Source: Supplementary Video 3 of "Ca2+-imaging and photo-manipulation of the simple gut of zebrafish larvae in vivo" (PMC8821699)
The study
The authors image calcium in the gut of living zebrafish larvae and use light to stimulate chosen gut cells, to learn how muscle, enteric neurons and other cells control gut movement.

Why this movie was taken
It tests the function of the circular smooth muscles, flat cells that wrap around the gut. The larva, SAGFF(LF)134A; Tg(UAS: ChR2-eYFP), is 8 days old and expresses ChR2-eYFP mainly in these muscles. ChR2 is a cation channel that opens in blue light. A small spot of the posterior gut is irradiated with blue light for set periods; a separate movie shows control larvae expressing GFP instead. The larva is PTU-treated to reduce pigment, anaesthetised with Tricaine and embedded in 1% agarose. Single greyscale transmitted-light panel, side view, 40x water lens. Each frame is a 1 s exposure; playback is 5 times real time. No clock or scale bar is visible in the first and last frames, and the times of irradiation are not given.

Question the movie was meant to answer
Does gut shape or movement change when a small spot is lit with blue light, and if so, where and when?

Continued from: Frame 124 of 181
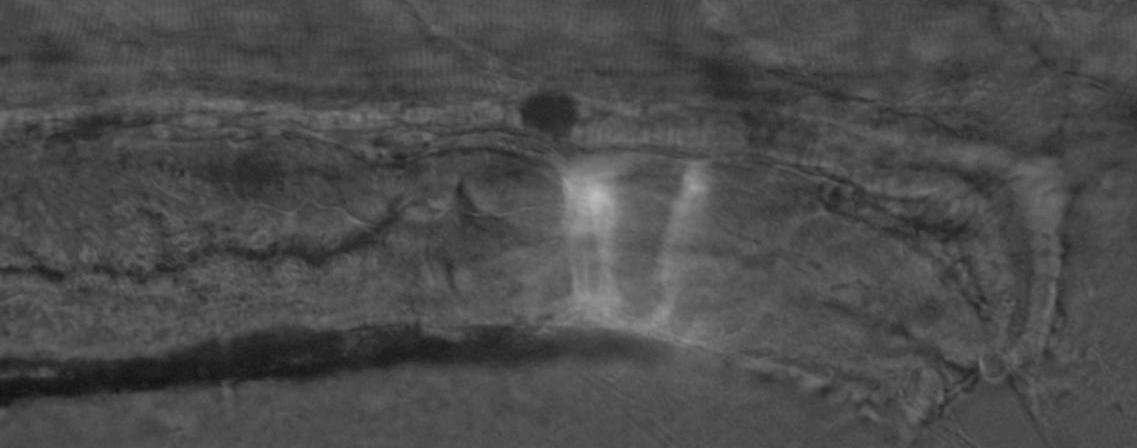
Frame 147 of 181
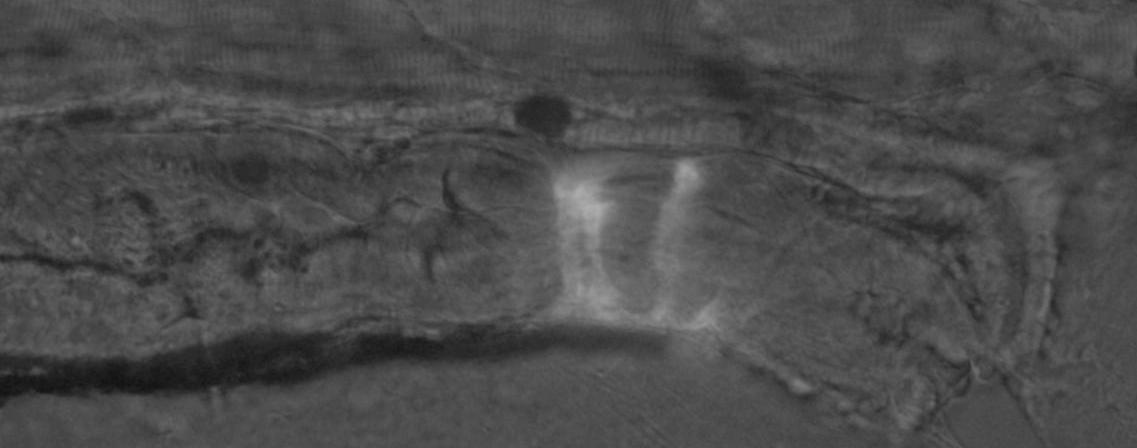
The lit circular muscle holds its second squeeze, now about 26 frames after the light returned, so sustained ChR2 current probably keeps myosin tension high again. The gut stays about as narrow at the eYFP bands, and no constriction spreads from them. Their fine strips blur into broader bands by frame 132, probably as the wall rolls or leaves focus.

The sixth spontaneous-looking movement, already under way in the anterior lining, reaches this closed ring by about frames 126 to 128. The anterior seam breaks up and the branched fold moves toward the vent until about frame 132; the bands follow by a smaller distance. Ahead of the ring the ventral border bulges out by almost a tenth of the gut's width, about twice as far as in the fourth and fifth movements in the dark, as if tissue or contents pushed backward were held up by the ring. The fold then drifts back, so the rhythm continues despite the local squeeze.

Between frames 143 and 147 the branched fold is drawn headward about twice as far as the pigment cell, and the ring and vent follow by less. From about frame 145 the most anterior lining slides the other way, toward the vent, so the next movement is beginning and the gut between is being shortened, perhaps by longitudinal muscle. The same pairing opened the third push.

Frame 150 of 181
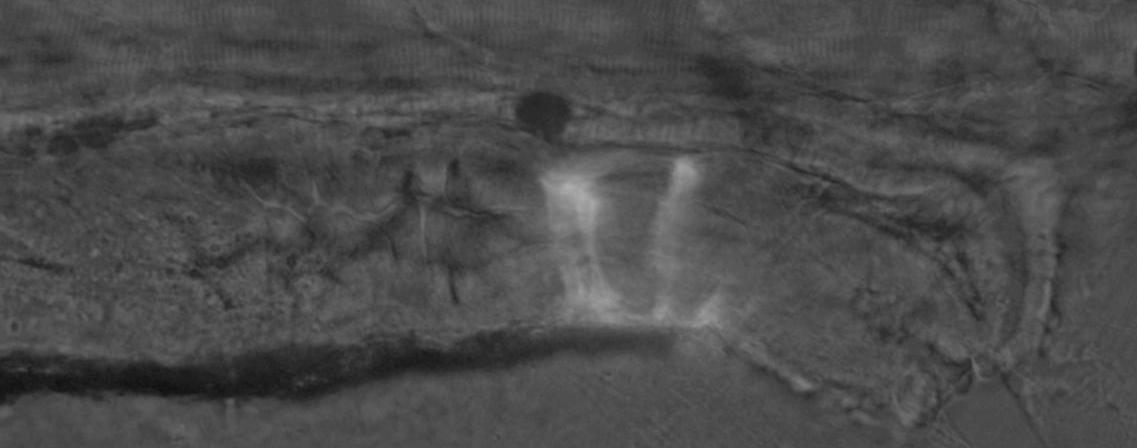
The seventh spontaneous-looking movement gathers strength ahead of the light-held ring, shortening the gut from both ends. The anterior lining slides fast toward the vent and slows by frame 150, while the dorsal end of the eYFP band nearer the head leans headward. The pigment cell and vent barely move.

The branched fold between them hardly travels until the last frame. Its neighbouring fold closes up on it and stands out as a second dark spike, as expected of lining crumpling lengthwise. The anterior seam breaks up and granular epithelium appears, probably as tissue rolls through focus. The ventral border ahead of the ring bulges out by about a tenth of the gut's width, more than in any earlier movement.

Convergence from both sides together with widening fits longitudinal muscle shortening the wall better than a simple push from circular muscle farther forward, though rolling of the wall could tilt the band too. Its first slide, at about frame 145, came about 23 seconds after the sixth began, close to the established rhythm. The ring neither opens nor spreads; it may be holding back the tissue pushed against it, although the fold did advance against it in earlier episodes.

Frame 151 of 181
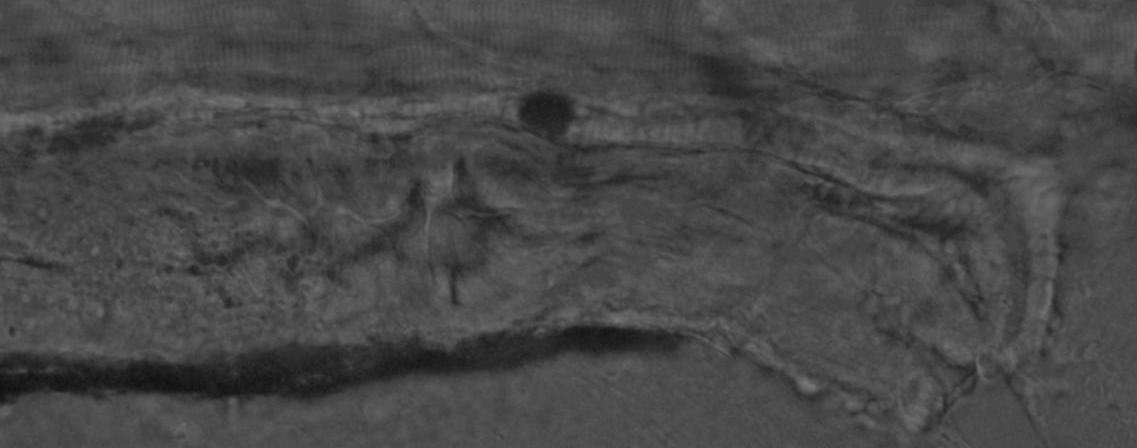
The second light pulse has ended, so ChR2 should be closing, but the circular muscle still holds its squeeze. The eYFP bands vanish between these two frames, after about 30 frames of light, close to the first pulse's 31. The ventral border remains arched beneath the formerly lit spot, and fine lines in the wall still converge there from the head side, much as they did just after the first pulse. The persisting tension again probably reflects calcium and phosphorylated myosin that outlast the channel current.

The seventh spontaneous-looking movement continues: the branched fold and its neighbouring spike move toward the vent, about two to three times as far as the pigment cell and vent, which also shift slightly that way, probably recoiling from the earlier headward pull. Because the ring has not visibly opened, this advance weakens my suggestion that it was holding the tissue back.

If the first release repeats, the wall should begin widening within a few frames. The push now under way could move the lining too, so the borders will be the better test.

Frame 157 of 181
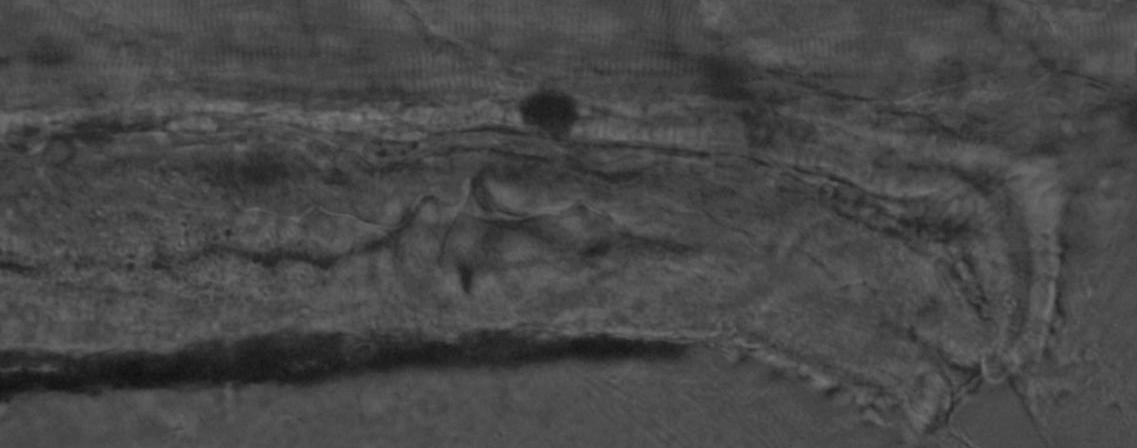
The formerly lit circular muscle relaxes for the second time, and the gut reopens at the lit spot again. The ventral arch starts to sink by frame 152 and largely flattens by frame 155, while the dorsal border straightens and the converging lines in the wall fade. More of the return is finished in these first few seconds than after the first pulse, perhaps because the lengthwise movement under way helps to stretch the wall; only the ventral border nearer the vent lags. Two pulses have now each given a local pinch and a release that begins within a second or two of darkness, which strongly supports ChR2-driven tension, although the GFP controls are still needed to exclude light itself.

The mucosa recovers much sooner this time. Behind the branched fold, the scalloped fold and its pointed tip begin to reappear at frame 153 and are plain by frame 155, so the lag after the first release is not a fixed property of the lining.

The seventh spontaneous-looking movement also subsides: the anterior lining eases headward, its seam rejoins by frame 156, and the second spike opens out. The branched fold still edges toward the vent, so lengthwise uncrumpling probably helps the folds reopen.

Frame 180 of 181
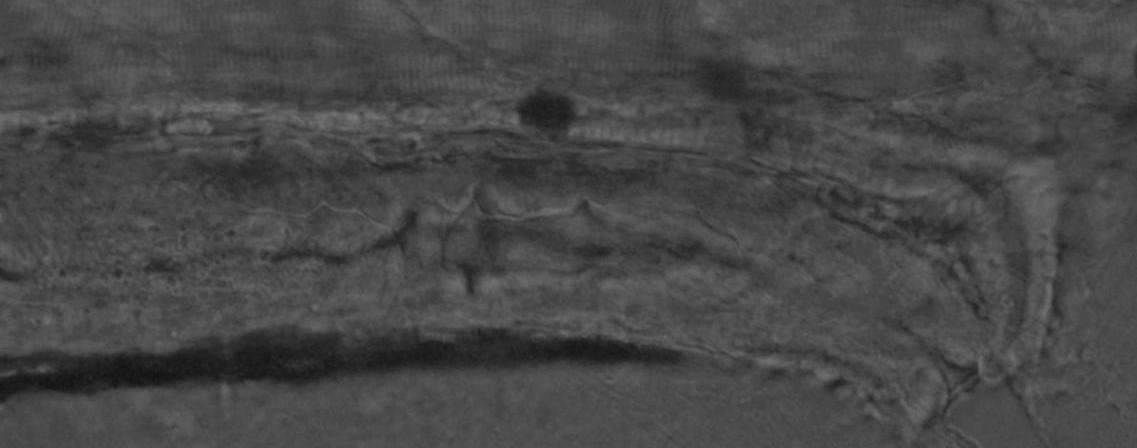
With the light off, the formerly lit circular muscle stays relaxed while the background rhythm produces an eighth spontaneous-looking movement. The branched fold first drifts headward until about frame 172 and the anterior seam stays nearly continuous, probably as muscle farther forward loses tone, as after the fifth push.

By frame 172 the most anterior lining already buckles, while the branched fold is still at its headward limit. The fold then jumps toward the vent by frame 176 and creeps a little farther by frame 180; the scalloped fold behind it follows less, the vent stays still and the anterior seam breaks up. This order supports a drive arising farther forward and reaching this region as a push or pull.

The onset comes about 25 seconds after the seventh, so two light pulses neither stopped nor obviously reset the rhythm. No pinch accompanies it. In this larva, light on circular muscle thus appears to cause a local, sustained, reversible squeeze, without launching a wave.

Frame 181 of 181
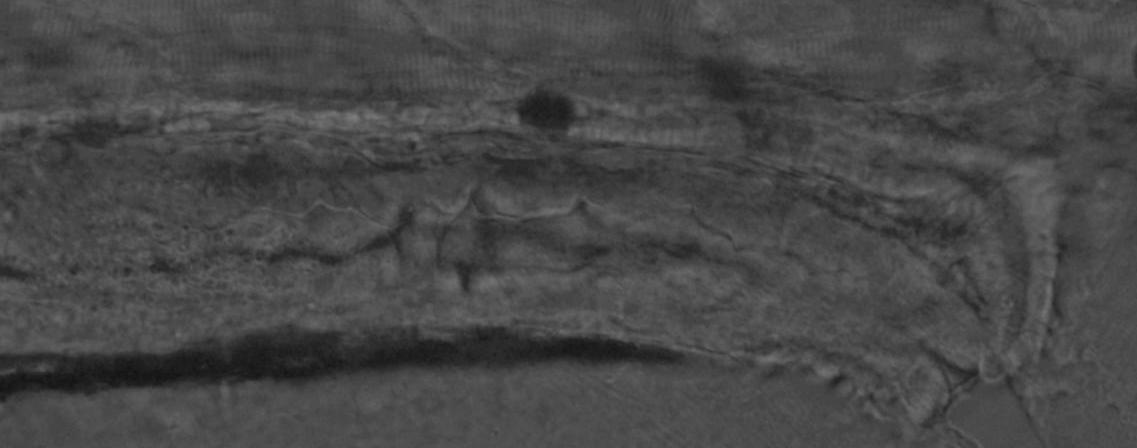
The mucosa around the branched fold starts to recover from the eighth spontaneous-looking push, while the formerly lit circular muscle stays relaxed. The branched fold, which had stalled at its farthest point over the last two frames, shifts slightly headward. The scalloped fold behind it follows by a smaller distance, and the vent, pigment cell and ventral pigment hardly move, so the lining is probably sliding back over the tissue beneath. Falling muscle tone farther forward or elastic recoil would explain this, but one small step cannot show whether the recovery will continue.

No glow or pinch returns about 30 frames after the second pulse. The movie therefore ends with its main answer intact: the gut narrowed at the lit spot in both pulses, held while lit and began to reopen within seconds of darkness. That fits direct ChR2 control of circular muscle, pending comparison with the GFP larvae. The lengthwise rhythm has its own source, which this movie does not identify.

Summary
Circular smooth muscle wraps the gut and narrows it when calcium-driven myosin pulls on actin. Here blue light probably bypasses the usual neural and pacemaker inputs by opening ChR2 and depolarising the lit cells. At about 1 s per frame, the gut was already moving before light: the lining slid lengthwise at about 0-5 s and again from about 23 s, without a pinch. The first pulse (about 30-60 s) closed a local ring, mostly within 2-5 s and fully by about 10 s, narrowing the muscle's outline by roughly a quarter. The ring held until the light went off; about half of the ventral wall's return came within 4-5 s and the rest over some 20 s. The second pulse (about 120-150 s) repeated the squeeze at the same place and reopened faster. Throughout, eight lengthwise movements arose about every 22-27 s. Each ran from the front of the visible gut toward the vent over roughly 1-5 s, widened the gut slightly rather than pinching it, and then recoiled, except the last, whose recovery was incomplete when the movie ended.

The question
Yes: gut shape changes where the light falls. The walls move inward at the eYFP bands from frames 31 and 121, stay narrowed to frames 61 and 150, and reopen from frames 62 and 151. No wave or second ring leaves the spot; nearby wall and lining are only pulled or displaced. Background movements keep their timing through both pulses.

The movie clearly answers where and when, since two pulses gave matching results and none of the dark-period movements pinched this wall. The authors' GFP control movie supports ChR2 as the cause: under two similar light periods its ventral border at the lit spot stayed put to within a small fraction of the shift seen here, while its own lengthwise waves continued about every 26-28 s. That is one larva lit at another stretch of gut with an unstated light dose, and calcium and voltage were recorded in neither movie.

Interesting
First, the rhythm ran through both pulses with no visible reset. Its rate resembles the roughly two propagating contractions per minute reported in 6-day larvae [PMC11708011]. In the authors' calcium movie, spontaneous activity fills broad rings of circular muscle that visibly pinch the gut; here the movements widened it, so longitudinal muscle shortening, or contents pushed from farther forward, is likelier in this view. Calcium imaging of both muscle layers, with light pulses at set phases, would test this.

Second, the ventral border ahead of the ring bulged more in the three movements that met a closed ring (about 12-22 against 7-12 in the dark, in units where the gut is about 180 wide). The ring may act as a partial barrier that holds up tissue or contents. This is only moderately likely: there are few events, and the last dark movement was also large. More pulses and a tracer in the lumen would help.

Third, the ring stayed local for 30 s. In mouse stomach, light-driven contraction did not need neurons, and ChR2-positive muscle activated unlabelled neighbours partly through gap junctions [PMC8039938], so some local sharing could explain why the wall narrowed across the dim gap between the two eYFP bands. Why it spread no farther is unknown. Waves may need neurons, which Tricaine could have dampened, since it acts preferentially on neural sodium channels [PMC4121177], although spontaneous waves did persist. Repeating without Tricaine, or with gap-junction blockers while imaging calcium, would help.

